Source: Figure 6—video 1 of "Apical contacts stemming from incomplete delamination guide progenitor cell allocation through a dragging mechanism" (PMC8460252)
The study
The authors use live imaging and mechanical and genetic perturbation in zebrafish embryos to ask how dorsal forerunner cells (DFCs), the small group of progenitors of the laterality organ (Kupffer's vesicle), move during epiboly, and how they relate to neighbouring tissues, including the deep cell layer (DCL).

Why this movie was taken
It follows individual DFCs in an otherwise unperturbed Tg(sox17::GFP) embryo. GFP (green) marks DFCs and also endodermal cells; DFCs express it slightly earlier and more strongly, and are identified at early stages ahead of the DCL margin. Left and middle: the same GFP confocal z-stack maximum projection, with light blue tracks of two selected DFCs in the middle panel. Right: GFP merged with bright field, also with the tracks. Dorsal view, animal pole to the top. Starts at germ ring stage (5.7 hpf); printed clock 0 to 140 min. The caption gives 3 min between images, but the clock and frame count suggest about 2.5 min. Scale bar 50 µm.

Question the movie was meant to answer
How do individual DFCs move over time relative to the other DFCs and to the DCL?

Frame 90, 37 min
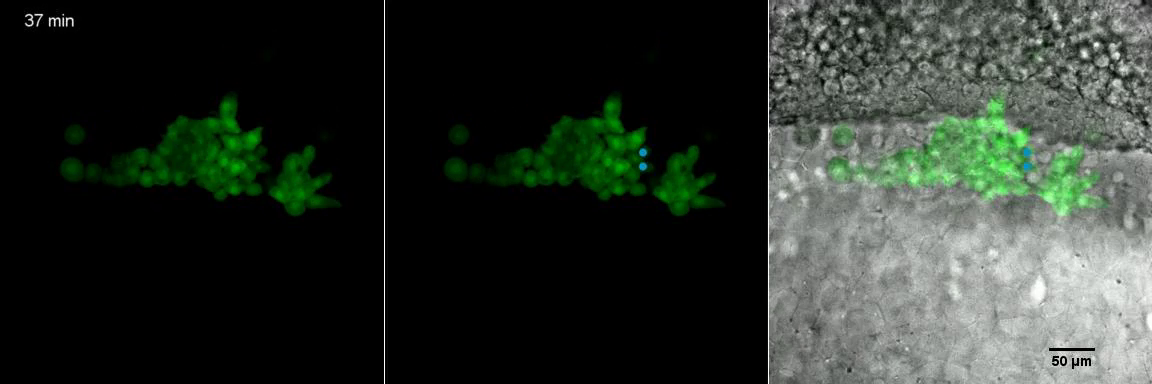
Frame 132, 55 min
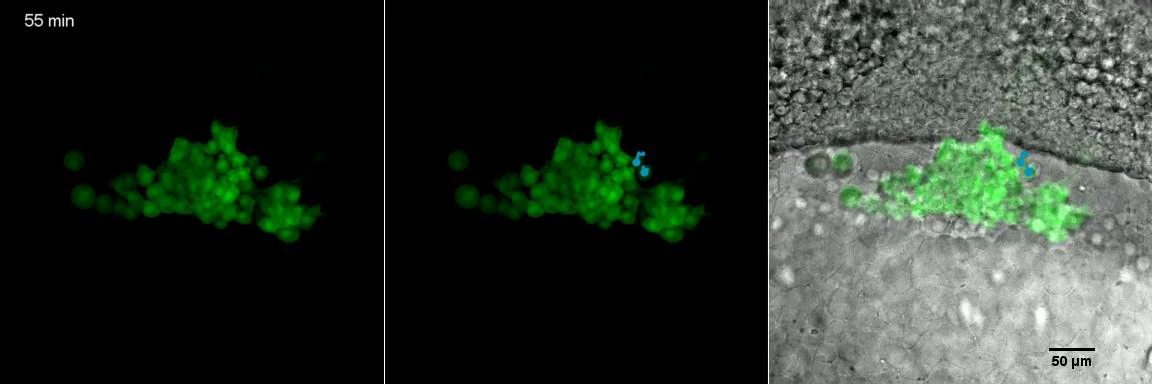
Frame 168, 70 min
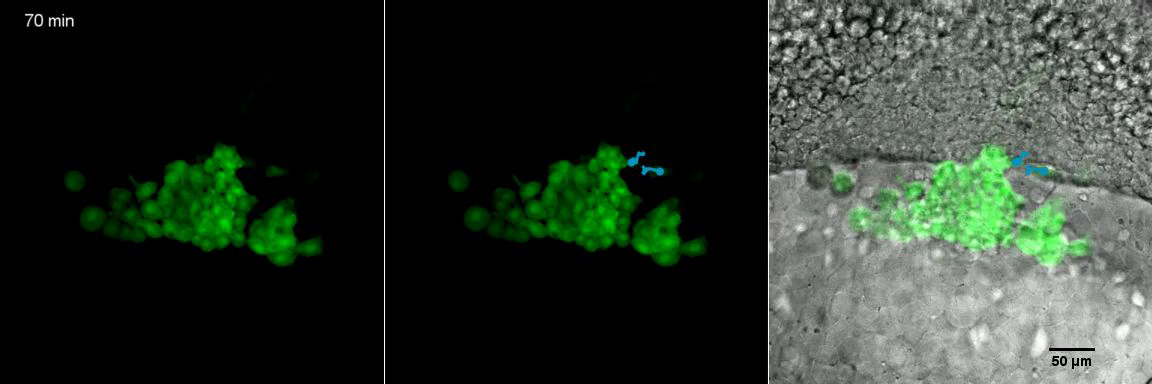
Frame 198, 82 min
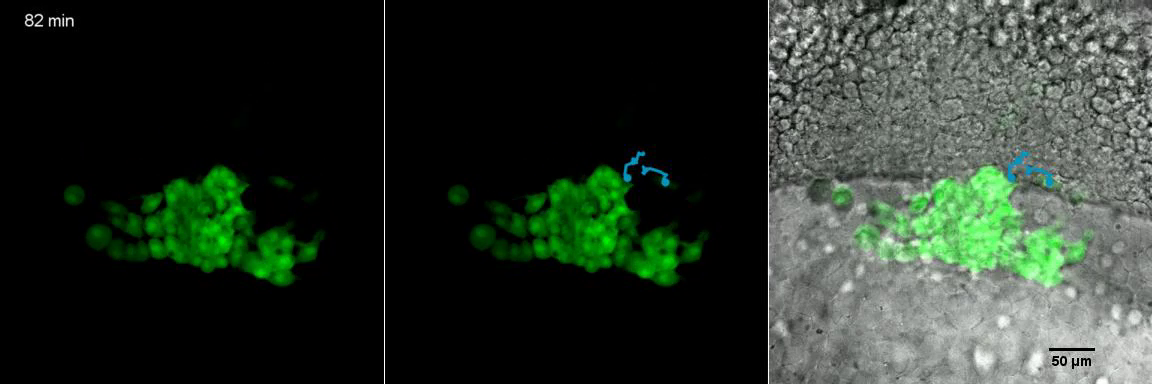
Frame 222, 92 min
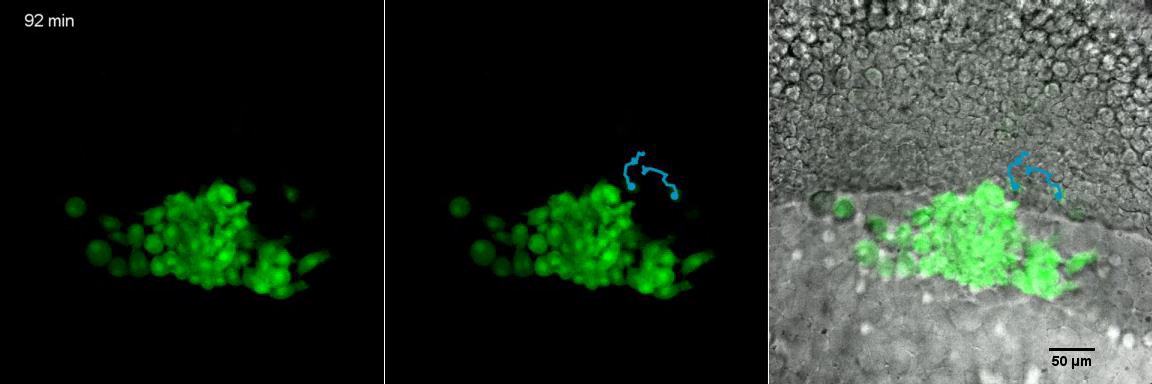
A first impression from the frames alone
A sharp, taut-looking corner persists on the cluster flank for about an hour where the strays were lost. Seen: at about 75 min a bright, fine pointed process appears on the flank below the peak, directed toward the departing spindle stray. A sharp corner stays at this spot in essentially every sampled frame to 140 min, near the DCL edge. Later, the border from the corner to the smaller cluster becomes a smooth concave arc while the smaller cluster is drawn in. Inference: protrusions elsewhere in this movie come and go within minutes, so a lasting corner beside a concave arc looks like a tension-bearing anchor (to the EVL, the DCL edge or a thin residual tether) with a contractile or stretched edge beside it. That edge could help pull the two clusters together. The notes mention the process only briefly and do not explain its persistence or the arc. The same cell may not occupy the corner throughout.

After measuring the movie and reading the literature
Lasting corner where progenitor cluster meets its neighbour
In one zebrafish embryo, a cluster of laterality-organ progenitors kept a corner at almost the same place for 75 minutes, right at the edge of the neighbouring cell layer, but the point blunted and re-formed, and nothing in the movie shows that it is a taut anchor.

What cannot be said comes first: this movie has no actin, myosin, junction, membrane or depth information at the corner, so neither tension nor the identity of the cells there is tested. One prediction of my own reading, a matching corner at the other end of the contact with the deep cell layer (DCL), was not met (sharp in 6 of 31 images), though the layer's edge was poorly traced on that side.

Dorsal forerunner cells travel to the vegetal pole as a cluster just ahead of the DCL. After two cells escaped, the cluster's flank kept a corner from 65 to 140 min. With a guide path it was located in 31 of 31 images and sharp in 23 of 31, with a median angle of 86° against 128° elsewhere; its sideways position varied by about 4 µm. It is not one lasting process. The spike of 72-78 min fades, a second finger grows at 87-90 min, and the point blunts around 100 and 120-130 min before sharpening again. Unguided linking broke it into shorter runs, and at one threshold another corner ran longer.

The corner sits at the DCL margin: within 8 µm in 23 of 31 images and nearer than the median flank point in 31 of 31, with the margin traced independently. The paper's membrane-labelled panel of this embryo shows the same meeting point. The best reading is a contact site where edge cells keep protruding. Adhesion, spreading or tension as the cause is inferred. In other embryos single cells lie drawn out along the DCL edge, and one of four other movies shows a similar lasting corner, with the DCL unlabelled.

The idea that an arc pulls the clusters together is weak but not excluded. The arc is smooth only in the last 13 min or so. The clusters were closing at about 0.65 µm/min before the corner existed; later sideways motion was about 0.4 and then 0.5 µm/min, a small rise on rough tracking. General convergence of these cells and the covering layer could suffice. Speeds of all parts are too similar to identify an anchor.

The source paper shows the corner in Figure 6B without comment, and reports protrusions at lateral and animal edges with short lifetimes. The nearest earlier work describes protrusion and repulsion at this boundary, with active RhoA and phospho-myosin there. What is left as new is small: recurrence at one site, in one embryo.

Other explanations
1) Tension-bearing anchor with a contractile or stretched arc that pulls the clusters together (about 18%). For: sideways position steady to ±3.8 µm; smooth late arc; apical attachments in this paper do carry pull (laser cuts). Against: arc in only the last about 13 of 75 min; clusters already closing before the corner (centroids 115 to 91 px apart, 0-50 min, 0.65 µm/min) and bridged by about 75 min; no clear later speeding of the small cluster's sideways motion (291.5 to 276.5 px over 50-100 min, 276.5 to 260.5 over 100-140 min: about 0.4 then 0.5 µm/min, rough after fusion; the slight rise does not exclude a late pull). DFC and EVL tracks converge generally, which could bring the clusters together without the arc.
2) Chance recurrence of ordinary lateral protrusions (about 15%). For: turnover seen; no corner shown at the left end; longer left-flank track at one threshold. Against: 31/31 images near the same place, though found with a guide path.
3) Residual tether to the stray (about 5%). For: first process points to the departing stray. Against: no visible thread, and the corner outlives the process.
4) Projection, threshold or display effect (about 7%). For: brightening, late saturation, compression, threshold-dependent angle, a bright round body in the late notch that may shape the arc. Against: visible at both relative thresholds, and at a bright-field edge.

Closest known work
PMC4958335 (opened at passages) is nearest: DFCs at the interface with neighbouring mesodermal precursors form protrusions that are pushed back on touching; Eph/ephrin signalling keeps the boundary, with active RhoA and p-MLC2 enriched there. Same: protrusive, probably contractile DFC boundary. What is left as new: protrusions recurring at one lateral site for 75 min in one embryo.
PMC8460252 (source, opened): lateral protrusions, apical attachments, coalescence; no lasting corner.
PMC11374761 (opened): DFC clustering after cdon loss; passages read say nothing on corners.
PMC4309897, PMC10482382 (search openings only): contractile cables at epithelial gaps and concave fronts, other systems.

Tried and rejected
Unguided corner linking at two thresholds: fragmented, does not show uniqueness. Speeds: tip, centroid and vegetal edge all 2.1-2.3 µm/min, cannot identify an anchor. Left-end corner prediction: 6/31 sharp, not met, with an unreliable left margin trace. Template tracks after fusion drift; rough guide only. My earlier counting of Fig 1 video 1 as a full repeat is withdrawn: its tail arises from a laterally arriving cell.

